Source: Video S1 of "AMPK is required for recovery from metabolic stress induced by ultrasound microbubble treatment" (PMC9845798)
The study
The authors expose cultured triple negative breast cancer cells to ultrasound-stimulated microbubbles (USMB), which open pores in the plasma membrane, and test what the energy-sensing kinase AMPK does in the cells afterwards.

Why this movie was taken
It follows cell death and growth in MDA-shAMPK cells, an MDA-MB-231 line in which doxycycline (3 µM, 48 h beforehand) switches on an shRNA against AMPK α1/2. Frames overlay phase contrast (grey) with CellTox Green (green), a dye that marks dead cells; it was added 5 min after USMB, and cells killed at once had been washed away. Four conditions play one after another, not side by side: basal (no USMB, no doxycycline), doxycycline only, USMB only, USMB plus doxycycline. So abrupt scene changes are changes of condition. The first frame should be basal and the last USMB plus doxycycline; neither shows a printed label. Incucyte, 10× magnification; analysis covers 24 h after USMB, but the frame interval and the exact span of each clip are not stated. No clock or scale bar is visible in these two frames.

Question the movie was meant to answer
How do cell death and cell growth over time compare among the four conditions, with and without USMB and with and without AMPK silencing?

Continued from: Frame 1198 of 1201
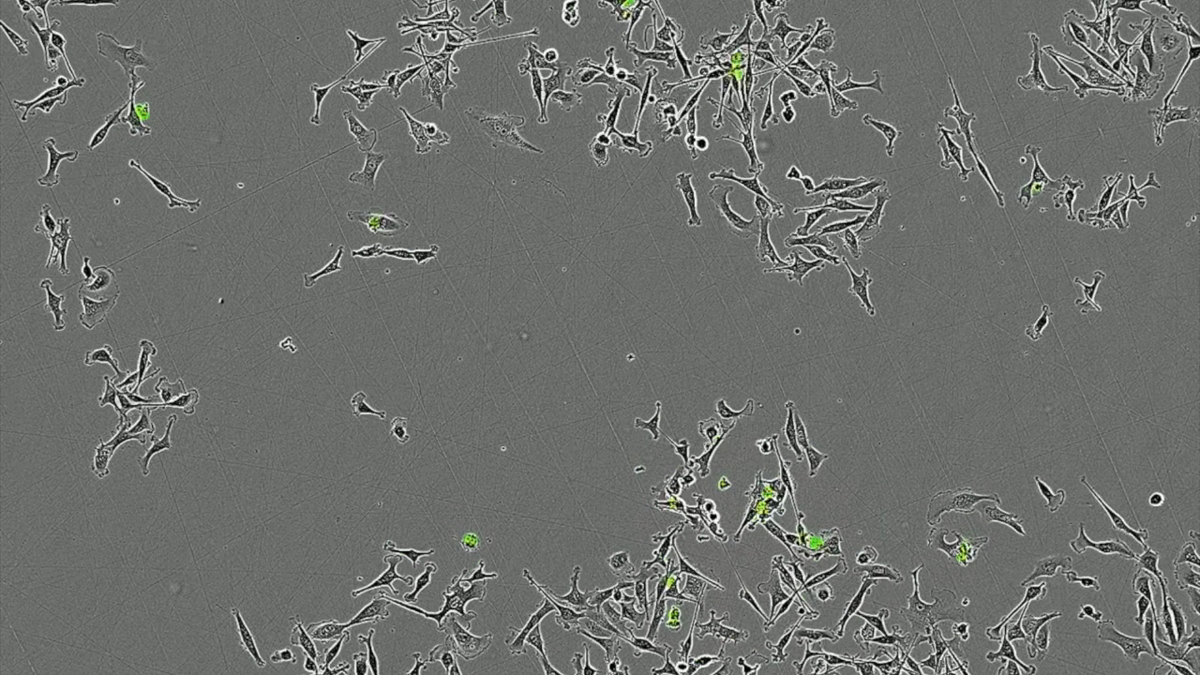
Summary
MDA-MB-231-derived cells survive membrane wounding if they reseal and regain enough ATP to move and divide; CellTox Green marks those whose barrier fails. The interval is not stated, so times are frame numbers. Each clip holds about 73 distinct images, which would be one every 20 min if it spans 24 h.

Basal cells (1 to about 300) re-spread, divided and formed nearly continuous mats, while CellTox sites rose from a few specks to ten or more. Doxycycline-only cells (about 301–601) also expanded into dense networks, with about four sites at the end; one cell there died in an apoptosis-like sequence beside a normal division.

USMB-only cells (about 604–900) started sparse with nearly twenty sites. Most death was already present, probably failed resealing. Survivors re-spread by 637, and clear divisions appear from about 640 onward; groups merged by 895.

Cells given USMB plus doxycycline (about 901–1201) began sparser still, with about twenty sites. Survivors re-spread and probably divided, but broad areas stayed empty at 1198. Sites fell to about a dozen through merging, loss from view or degradation, not recovery. Knockdown itself was never visible.

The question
The movie answers partly. USMB clearly raises death, mostly early: compare 1 and 301 with 604 and 901. Doxycycline alone shows no obvious toxicity or growth block (538, 601). Covered area rises about 1.8-fold in both unwounded conditions, 2.1-fold after USMB and 1.9-fold after USMB plus doxycycline; automated counts of cell bodies rise roughly 1.6 to 1.7, 1.8 and 1.5-fold or slightly more. USMB plus doxycycline ends sparsest mainly because it starts sparsest, so slower regrowth after AMPK silencing is at most slight here. Initial death is the clearer difference: similar site numbers, but about one per six cell bodies with doxycycline against one per nine without. That would fit AMPK loss worsening early survival, yet it is one field per condition, washed-away cells are uncounted and dose may differ. Later counts are distorted by merging, movement and dye dimming. Crowding compresses growth measured by area or automated counts in the unwounded conditions. In HL-60 cells, perforated survivors largely stop proliferating (PMC7933147), so the dividers here may include many never perforated. Normalized, replicated counts, a poration marker and confirmed knockdown are needed.

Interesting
1. Living cells drag, gather and apparently carry dead material. One elongated cell divides with a stained patch attached (778–895), and after USMB plus doxycycline an unstained crescent cell crawls over a two-spotted corpse and draws in a second one (901–982). This could be adhesion or engulfment. Movement is fairly certain, engulfment uncertain. Confocal imaging with a membrane label and a pH-sensitive corpse dye would distinguish them.

2. CellTox brightness is not a simple death clock. In both wounded clips, corpses that never move brighten about two- to threefold over the first 75 or so frames, then lose two-thirds or more of that peak. Slow dye loading followed by DNA degradation is likely, so total signal can rise or fall with no change in the number dead. The course is measured; its cause is a guess. Pre-killed cells imaged in the same dye would test it.

3. Giant flat cells remain undivided across conditions, and one at the upper left spreads after USMB and persists (637–853). On one in doxycycline only (301–463), smaller cells divide yet stay rounded. Probably polyploid, such cells might tolerate wounding and outlast treatment. Persistence is clear, but ploidy and special resistance are guesses. Measure DNA content and compare survival by cell size, with longer follow-up for division.

